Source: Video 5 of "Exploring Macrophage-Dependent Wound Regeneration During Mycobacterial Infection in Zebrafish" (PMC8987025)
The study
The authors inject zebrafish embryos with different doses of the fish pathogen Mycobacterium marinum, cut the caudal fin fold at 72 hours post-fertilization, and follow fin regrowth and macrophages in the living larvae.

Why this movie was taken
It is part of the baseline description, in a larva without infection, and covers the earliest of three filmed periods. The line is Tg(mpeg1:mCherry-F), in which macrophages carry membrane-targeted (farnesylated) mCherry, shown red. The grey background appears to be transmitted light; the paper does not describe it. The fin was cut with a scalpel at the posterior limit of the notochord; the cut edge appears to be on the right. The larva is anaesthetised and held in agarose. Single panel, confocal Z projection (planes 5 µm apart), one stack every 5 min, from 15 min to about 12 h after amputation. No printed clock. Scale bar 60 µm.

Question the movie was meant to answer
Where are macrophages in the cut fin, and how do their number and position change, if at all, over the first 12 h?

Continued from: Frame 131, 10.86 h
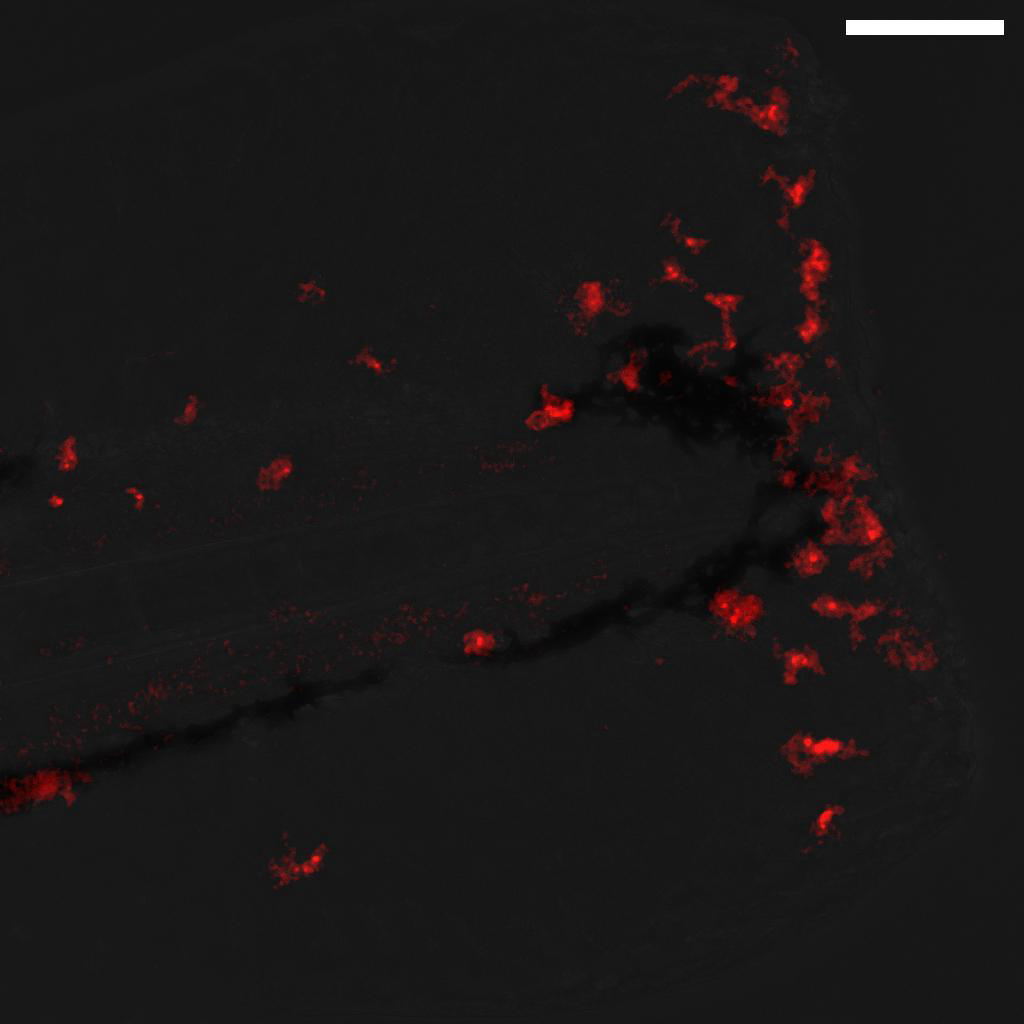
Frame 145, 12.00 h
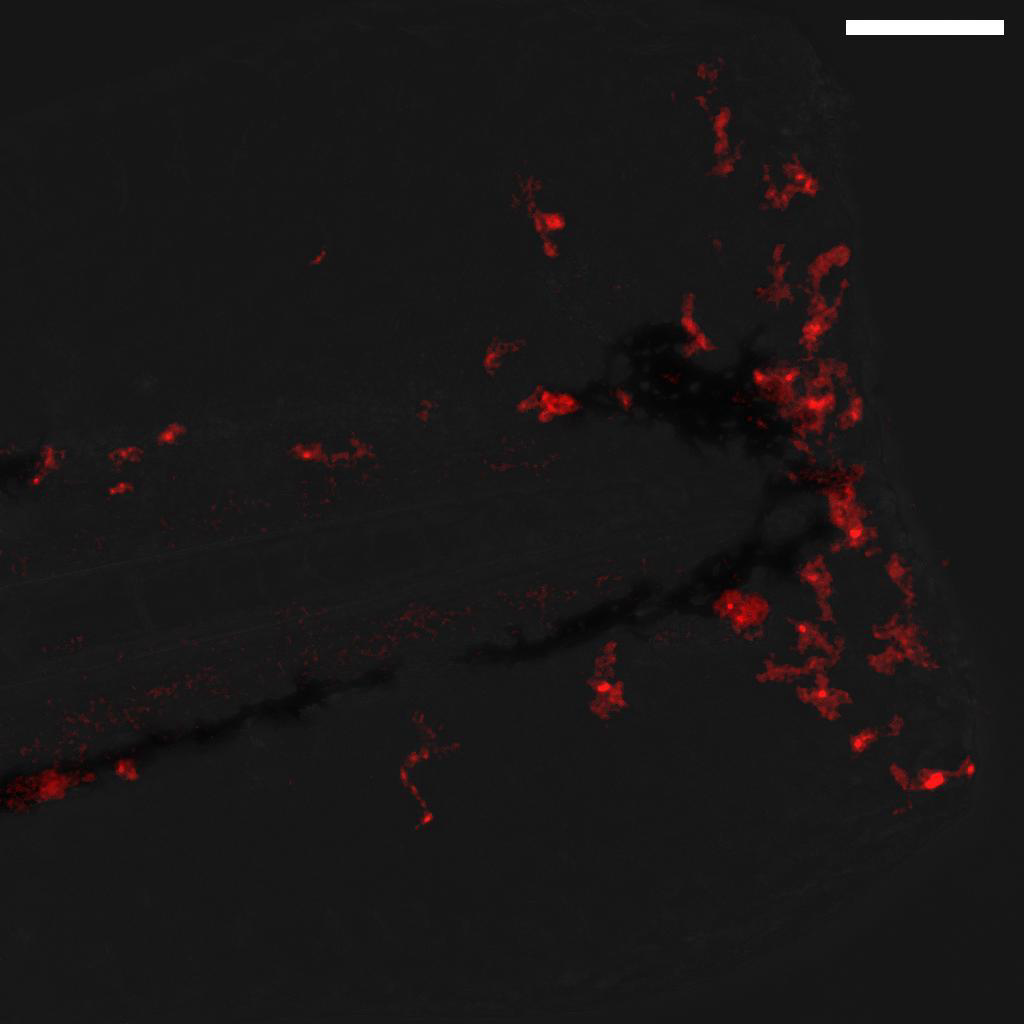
Macrophages reoccupy the ventral margin, so the loosening I read as weaker retention was temporary. The two lowest ventral cells turn back tailward after about 11.0 h, gaining roughly 30–40 µm by 11.3–11.4 h; by 11.5 h a macrophage lies against the ventral corner of the cut, with a process along the edge, and one is still there at 12 h. The crowd at the notochord tip meanwhile thins by about a third, so the same population is probably spreading from the tip along both sides. Dorsally, the uppermost macrophages draw back from the edge while neighbours bunch beside the dorsal melanophores.

Supply is now slow and indirect. One macrophage follows the ventral melanophores toward the bright immobile cell, then swings into the fold; the fold straggler stretches into a thin strand, gaining about 45 µm over more than an hour. On the dorsal side, one climbs away from the pigment and lingers, while the pigment-associated cell sends out processes but ends where it began.

About 30 macrophages, perhaps a few more, remain, more than half of them near the cut. The wound thus keeps a mobile population by exchange, with no sign of dispersal by 12 h; debris or repair signals probably sustain it.

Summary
Macrophages colonise this uninfected wound in stages, then hold it as a changing population. At 0.25 h about ten are visible, mostly around the notochord-tip melanophores, and none has massed at the cut. Two nearby cells move first, by 1.56 h. A lone fold macrophage sets off after about 2.05 h, and from 3 to 4.5 h newcomers enter along the trunk and folds. Numbers reach about 30 by 5.7 h and then change little. This local-then-distant order matches other larval wounds, where later cells come mainly from the caudal haematopoietic tissue (PMC7604347).

Redistribution next builds a wound-side arc, spaced by 7.0 h and clearly lined up along the cut at 7.35 h. The line soon breaks, but cells keep collecting near the cut until about 9 h. They bunch, part, retreat and return, and are partly replaced by arrivals travelling at roughly 2–4 µm/min. The ventral side loosens by 10.9 h and is reoccupied by about 11.5 h, while the crowd at the notochord tip thins. This behaviour suggests a broad, weakly retaining zone in which cells patrol. In other fin wounds, damage signals attract macrophages and the cells clear debris; neither is visible here, and closure and regrowth cannot be judged.

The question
In this larva, macrophages begin mostly around the notochord-tip melanophores and along the trunk (0.25 h). Visible numbers roughly triple, to about 30 by 5.72 h; afterwards the total area of labelled cells grows only about 10–15%. Position changes more than number: the part of that area lying within 50 µm of the cut is about 3% at 0.25 h, 20% at 5.7 h, 40% at 7.0 h and roughly 55% from about 9 h to 12 h. There is no dispersal by then.

The movie answers the question clearly for direction and timing, but only partly for exact numbers. Touching cells, melanin and cells leaving the field or focal range blur the counts. With one larva and no uncut control, it cannot show how general the response is; a companion uninfected larva filmed from 5 h already has a band along the cut at that age, so timing probably varies.

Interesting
1. One bright macrophage beside the ventral melanophores moves only about 28 µm tailward in 12 h, together with them, while others visit and pass it. It could be a resident, a debris-laden cell or several tightly packed cells. The immobility is clear, the identity unknown. Photoconversion, a nuclear label and a phagocytosis reporter would test this.

2. Many ventral arrivals follow the melanophore border, often in file, whereas dorsal cells wander more. The border may mark a matrix, vessel or tissue-boundary path rather than pigment guidance; in other larvae macrophages crawl along the outer surface of vessels toward wounds (PMC7604347). I am moderately sure of the pattern. Tracking several larvae with vessel or matrix labels, and larvae lacking melanophores, would separate these.

3. The melanophores shift about 25–35 µm tailward while the margin moves much less. Stump relaxation, wound contraction, growth or mounting strain could cause this. The shift is clear, its cause uncertain. Uncut mounted controls, epidermal and notochord labels, and myosin inhibition would help; macrophage tracks should also be corrected for it.

